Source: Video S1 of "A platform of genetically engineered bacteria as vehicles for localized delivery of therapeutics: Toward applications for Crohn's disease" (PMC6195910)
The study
The authors engineer E. coli to respond to nitric oxide (NO), a marker of gut inflammation, by making a therapeutic protein and by switching on the motility protein CheZ. Cells without CheZ tumble continuously instead of swimming forward. Hmp is the bacterial protein that removes NO; some strains lack its gene (Δhmp).

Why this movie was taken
The paper says only that its online videos show Δhmp samples, and this file has no descriptive caption. The exact strain (Δhmp with or without cheZ, or with a plasmid making CheZ under NO control) and whether the NO donor (NONOate, usually 50 µM) was added are unsure. One grayscale panel shows many bacteria, bright on black, suspended in liquid; probably eGFP fluorescence from plasmid pT5G, which the authors use for imaging, but this is not stated for this file. Scale bar 50 µm; 71 frames, frame interval not given.

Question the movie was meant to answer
How do E. coli cells without hmp move, if at all, under the condition filmed?

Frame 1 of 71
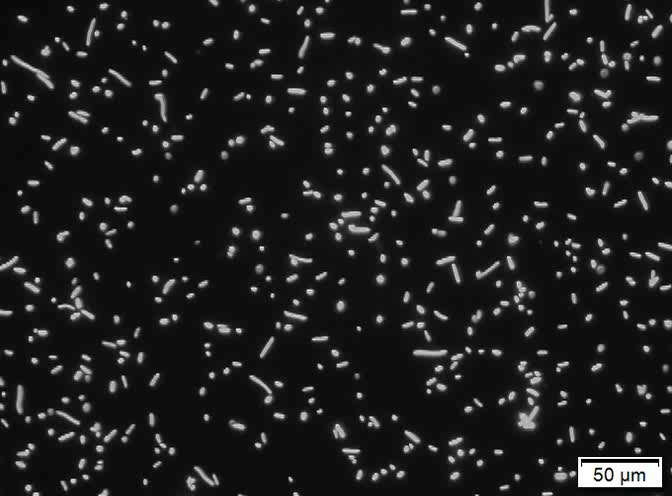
These are E. coli lacking Hmp, the flavohemoglobin that normally converts nitric oxide to nitrate, so any NO present should persist longer inside them and hold NO-responsive promoters on. E. coli swims when its flagellar motors turn counterclockwise and the filaments bundle; phosphorylated CheY binds the motor switch and triggers clockwise turning, which splays the bundle and tumbles the cell. CheZ dephosphorylates CheY, so cells without it tumble almost constantly and go nowhere. The movie asks which behaviour these cells show, though whether they carry cheZ, or received NO donor, is not stated.

For now the population is dispersed as mostly single cells, with a few touching pairs and one compact clump. Their signal, probably constitutive eGFP, marks the cell bodies but not the flagella, and does not by itself report CheZ. Most are short rods, some seen nearly end-on as dots or slightly defocused, as expected for cells free to tilt in liquid. A minority are filaments, mostly about 9–17 µm with the two longest past 20 µm, which have grown without completing division, perhaps from plasmid or expression stress; others are paired as if recently divided. A single frame cannot separate swimmers from tumblers or drifting cells; displacement and reorientation of individual cells will.

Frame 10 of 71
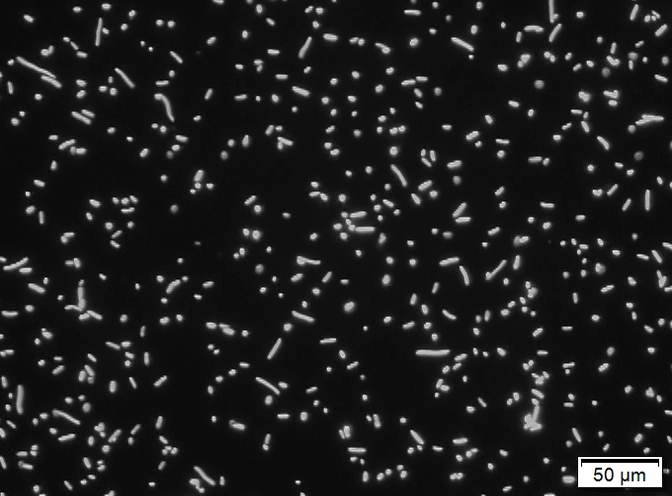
The suspended bacteria are being carried passively rather than swimming. Most shift the same way, roughly 3–5 µm, and neighbours largely keep their spacing; independent swimmers would have scattered in different directions. A few cells, including some filaments and several dim, out-of-focus cells, hold their positions while others pass, so this is liquid flow rather than stage movement. The stationary ones are probably stuck to a glass surface. The compact clump is held too, but at one point: the outer tip of its projecting rod stays put while the rest swings downstream around it, like a vane.

Within that drift, individual cells pivot: short rods change angle or tip toward end-on, and two rods touching in a V change their angle. Thermal rotation can do this to micrometre-sized cells, as can motors that keep switching clockwise and breaking up the flagellar bundle. The result fits cells without working CheZ, but paralysed or unflagellated cells would look much the same. No sustained run stands out, though without a frame interval this stretch may be too brief to exclude slow swimming.

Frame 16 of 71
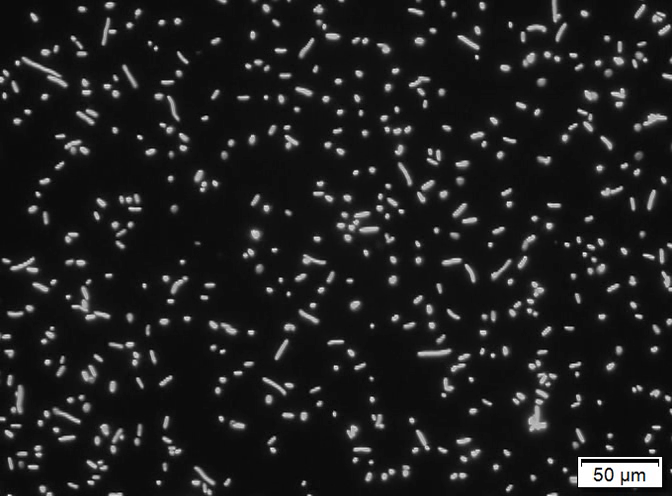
Liquid flow still carries these E. coli, and they are not swimming. Most cells, from short rods to filaments of 10–16 µm, advance together by about 3–4 µm in the same direction over these six frames. The frames are unevenly spaced, with some steps about twice as long as others, and allowing for that the drift is as fast as before. Swimmers would add their own headings, and a cell's progress would depend on its propulsion; I see no cell clearly outrunning, crossing or reversing the stream.

Cells that stay put, probably adhering to glass, explain the changing contacts. Of two rods forming a V, one remains while its partner drifts away, and elsewhere a rod closes on a nearly stationary neighbour. Part of this V's earlier change of angle may therefore have come from one member being held while the other was carried on, not from active rotation.

Some rods still pivot or foreshorten as they drift. Shear, Brownian rotation or constant tumbling without CheZ could each do this, so the absence of runs is clear over this interval, but its cause is not.

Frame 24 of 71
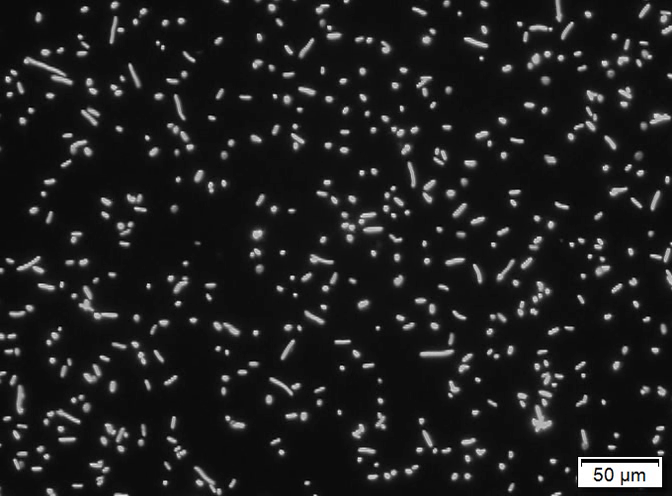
The cells are still carried by the liquid rather than swimming, and the current is slowing. Over these eight frames most free cells advance about 2–4 µm in the same direction as before; allowing for the uneven frame spacing, that is roughly a quarter slower. Filaments travel as far as many short rods, as expected of passengers in flow. The cells that barely move include short rods and filaments, so attachment or closeness to the glass, where flow is slowest, probably explains the spread in speed better than differences in propulsion.

Short rods change orientation most: one upright rod swings to nearly lengthwise with the stream, another turns by roughly 45°, and long free filaments turn only a little. Rotational drag rises steeply with length, so thermal rotation would produce this, but constant tumbling would also turn short cells more easily, so CheZ loss is neither shown nor excluded. The compact clump keeps swinging downstream about the fixed outer tip of its projecting rod, which passes upright and now leans the other way. That is a body tethered by one point and pushed by the flow; a rotating motor at the tether would be expected to spin it. No cell makes a clear run.

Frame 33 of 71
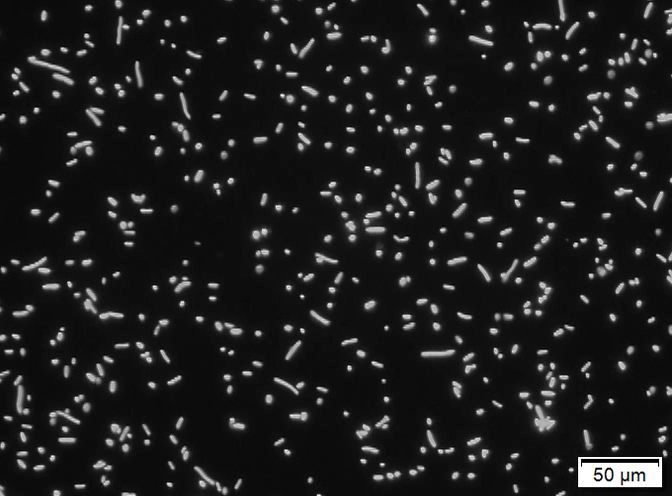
The bacteria remain passengers in a weakening flow. Free rods and long filaments alike advance about 2–4 µm in the same direction over nine frames, now about 40% slower than at the start once uneven frame spacing is allowed for. The cells' random sideways jitter per frame stays the same, so the liquid itself is slowing and this is not a change in frame timing; a current dying away after sample loading is a likely reason. This makes the test for swimming cleaner: self-propelled cells should stand out more as the background drift falls, yet no cell clearly runs ahead, against or across it.

Several filaments and dim cells barely move while neighbours pass, so they are probably held at or near the glass. One bright stationary cell gains a neighbour alongside it by passive approach.

Rotation continues without net travel. One short rod seen nearly end-on comes to lie flat, while a free filament swings only slightly. Brownian rotation suffices for this, so missing CheZ, paralysed motors or absent flagella all remain possible.

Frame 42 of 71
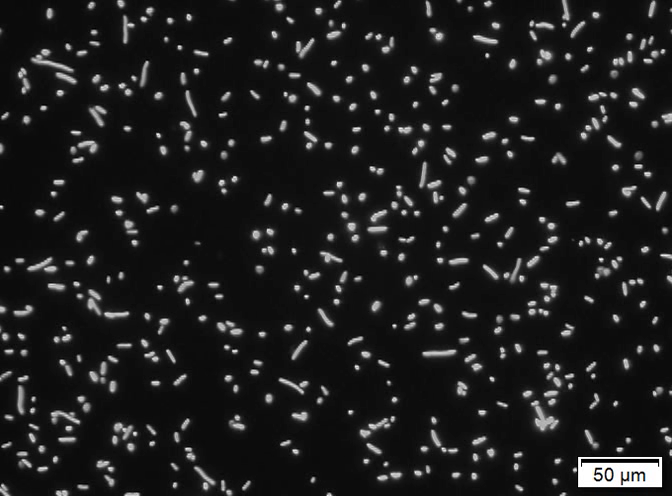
The free bacteria are still being carried, not swimming. Short rods and filaments again advance about 2–4 µm over nine frames in the same direction; the flow eases further to its slowest near frames 39–40 and is starting to quicken by frame 42. Several long cells and a few dim ones hardly move while neighbours pass, consistent with contact with the glass or very slow flow next to it.

The drifting filaments now rotate enough to be informative. One swings by roughly 20° through upright and another tilts slightly the same way, while others turn in the opposite sense. The drift is almost equally fast across the whole field, so shear in the plane of view is negligible and cannot be turning them. Thermal rotation or weak, uncoordinated flagellar torque remain, as does the steeper speed change away from the glass, which can tip a tilted rod either way. Without runs to interrupt, constant tumbling from missing CheZ still cannot be distinguished from no motor activity at all.

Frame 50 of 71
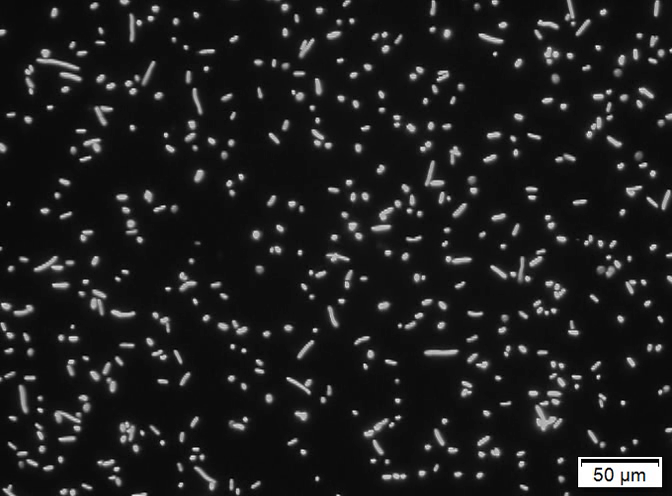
The bacteria remain passive cargo in a current that is picking up again. Over eight frames most free cells, short rods and filaments alike, advance about 3–4.5 µm in the same direction, roughly 40% faster than in the last interval after allowing for frame spacing, and none makes a run of its own. A quickening shared by nearly all free cells belongs to the liquid. One long filament drifts into contact with a slower short rod ahead of it, while another filament and a few rods scarcely move. Speed therefore does not follow cell size, and differing distance from the glass, or adhesion to it, probably sets it.

Reorientation continues without propulsion. A short oblique rod swings upright, and two touching rods that formed a V come out of that shape as one flattens and the other looks nearly end-on. Two free filaments that leaned the same way turn in opposite senses, one tilting further and one coming upright, which again argues against a single in-plane shear. Thermal rotation is the simplest explanation. Constant tumbling without CheZ remains possible, but these cells show no jerky wobble that would specifically point to working motors.

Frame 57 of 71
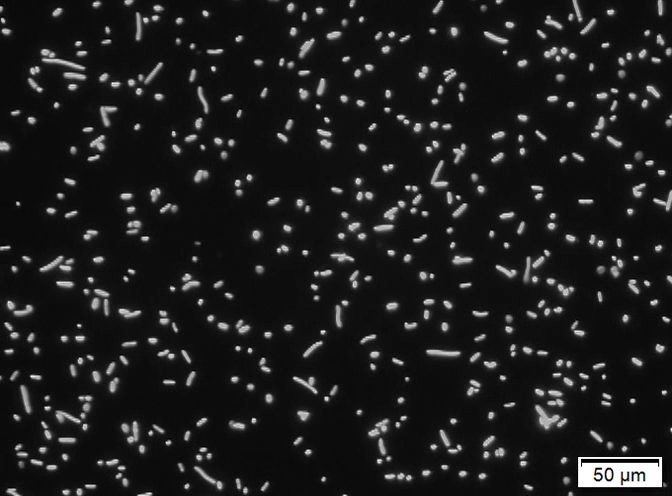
The free bacteria are still carried by the current, with no sign of swimming. Over seven frames most short rods and filaments advance about 2.5–4 µm in the same direction, and the flow is still quickening slightly. The longest horizontal filament moves only about 1 µm and several isolated cells hardly move, which fits attachment or slow flow near the glass. The clump stays hinged at the outer tip of its projecting rod.

One short cell reaches the upstream end of a slow filament and starts to travel along it, their outlines overlapping. The two probably lie at different heights, so this supports depth as one reason for unequal speeds. A tight group of short cells spreads out along the stream, and a filament leans further over as it advances faster than the short rod at its base, so that tilt may reflect contact rather than free rotation. Another rod-and-filament V travels as a unit while its angle opens, suggesting loose adhesion or simply shared drift. One separate filament swings upright, which thermal rotation can explain. Constant tumbling without CheZ remains compatible, but this motion gives no specific evidence of motor activity.

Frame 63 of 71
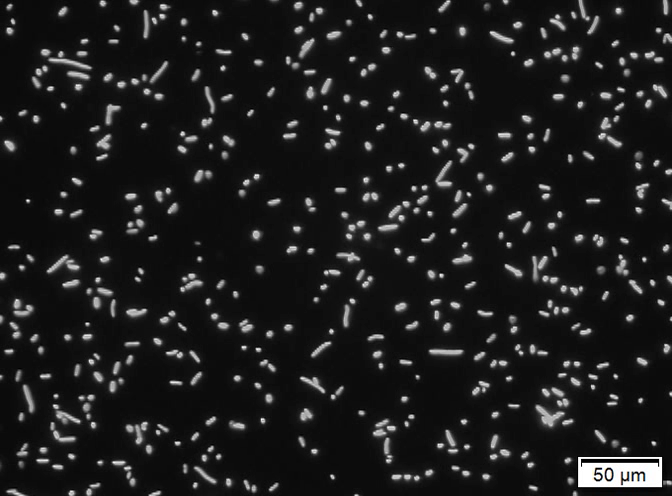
The free bacteria are still carried by the current, and it has picked up a little: short rods and filaments alike advance mostly 3–5 µm over six frames in the same direction, with none making a run of its own. The shared speed-up belongs to the liquid, since the cells' random sideways jitter has not grown with it. The long horizontal filament moves about 2 µm, several dim cells and a few bright rods stay put, and the clump swings a little further downstream about the fixed tip of its rod, as expected for cells on or near the glass. The short cell overlapping a slow filament moves on along it to near the downstream end, still overtaking it as if carried in a faster layer.

Reorientation is again strongest in short cells. One oblique rod swings upright by roughly 45° within three frames and then holds that angle, more like a chance thermal turn than steady spinning. Two rods lying side by side open into a V, so their contact is loose. A filament leans further over the rod at its base as both drift, narrowing their angle. None of this requires motors, though constant tumbling without CheZ remains possible.

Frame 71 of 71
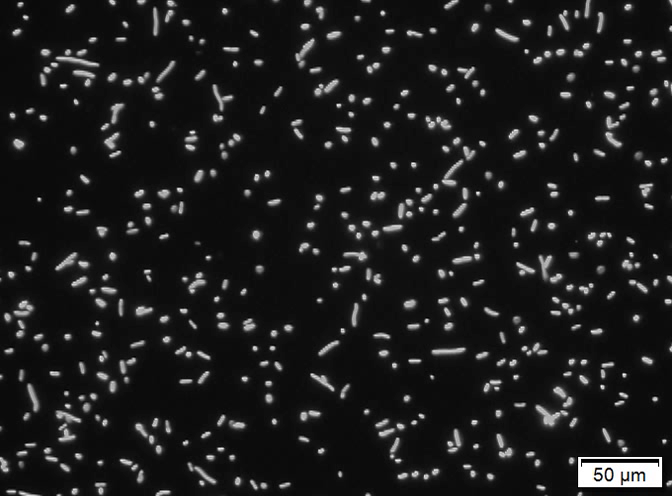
The bacteria end the movie as they began it, carried by the current and not swimming. Free short rods and filaments mostly advance 4–6 µm over these eight frames, close to the previous rate, and their common heading has veered by roughly 10° since the start, again a property of the liquid. Several single cells stay put, the long horizontal filament creeps about 2 µm, and the clump remains hinged at its rod's tip, having swung through roughly 75–80° over the movie.

These speed differences create new contacts: a drifting filament reaches a slower short rod, forming a Y, and the short cell that travelled along a slow filament leaves its downstream end, so that overlap was passing, not binding. The leaning filament above its slower base rod tilts further until its tip meets a small pair of cells. One short oblique rod turns upright over the first few frames, then holds, with no sustained spinning.

Across all 71 frames, I see no convincing run by these Δhmp cells. That fits absent CheZ activity, but Brownian rotation of non-motile cells fits equally well. Separating these would require labelled flagella, tethered-cell motor recordings or a known frame interval, plus a CheZ-induced comparison.

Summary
*E. coli* swims when counterclockwise motors bundle its flagella. Phospho-CheY switches motors clockwise, causing tumbles, and CheZ removes that phosphate. Without Hmp, NO should persist, so an NO-driven CheZ gene could stay on, but this movie reports neither molecule.

What it shows is a suspension carried by liquid. From frame 1 to 71, free rods and filaments share one direction of travel; one upright filament covers about 40 µm, averaging roughly 0.6 µm per frame. The current eased smoothly to a little over half its starting speed near frames 39–40, then recovered to slightly above it. The cells' random jitter did not change, so the liquid, not the frame timing, varied. The frame interval is not given and some steps are about twice as long as others, so no speed in seconds can be given.

About one cell in ten hardly moves in any interval, and the long horizontal filament creeps only 11–12 µm. They are probably attached to glass or in slower liquid beside it. The clump is hinged: the outer tip of its projecting rod stays fixed while the rest swings downstream by about 75–80°. Unequal speeds make and break contacts, such as the filament meeting a slower rod by frame 71. Short rods reorient most, sometimes 45° within three frames (57–63), without making runs.

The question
These Δhmp cells move by passive drift plus reorientation, with no convincing swimming. Frames 1, 16, 42, 57 and 71 show the shared displacement of short rods and filaments; the cells that stay put show that liquid, not the stage, is moving. The paper's Video S2, at the same scale, shows what runs would look like: many cells cross the field in straight lines at roughly 2–4 µm per frame in differing directions. Its conditions are not stated in its caption either.

The movie answers partly. Lack of directed swimming is well supported for cells that can be followed, although brief or slow runs could be missed in this crowded field. The cause is not shown: constant tumbling without CheZ, idle motors, missing flagella and Brownian rotation all remain possible. In other work, ΔcheZ tumblers also had almost no net travel but turned about a hundred times faster than passive particles of similar size, at 1.6–2.4 rad²/s (PMC3329434). If frames here are about 0.1 s apart, a guess from typical swimming speeds applied to Video S2, these rods turn several times more slowly than that, nearer to passive rotation. That leans away from vigorous tumbling without excluding it. The strain, and whether NO donor was present, cannot be identified.

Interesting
1. Filaments of about 9–17 µm, and two longer than 20 µm, persist among short rods, and most drift alongside them. This could mean division arrest from plasmid burden, SOS response or NO damage. Their presence is certain, the cause a guess. Compare plasmid-free and plasmid-bearing cells with and without NONOate, using FtsZ and SOS reporters.

2. Near the upper edge, a filament and shorter rod nearly end to end in frame 1 lie side by side by frame 42, and remain neighbours to frame 71. They may be late-separating siblings, weakly adhering cells or chance companions in the same flow layer. I am moderately sure of the rearrangement, not the relationship. Membrane dye and lineage imaging from before loading would test it.

3. The clump pivots about one fixed pole of a cell, while a short cell passes along and off a slow filament (frames 52–68). The first suggests one-point adhesion, perhaps through fimbriae, flagella or Ag43; the second suggests that depth also sets speed. The pivot and the passing are clear; the adhesin and the heights are guesses. Vary flow, measure depth, and compare fim, fliC and flu mutants on passivated glass.

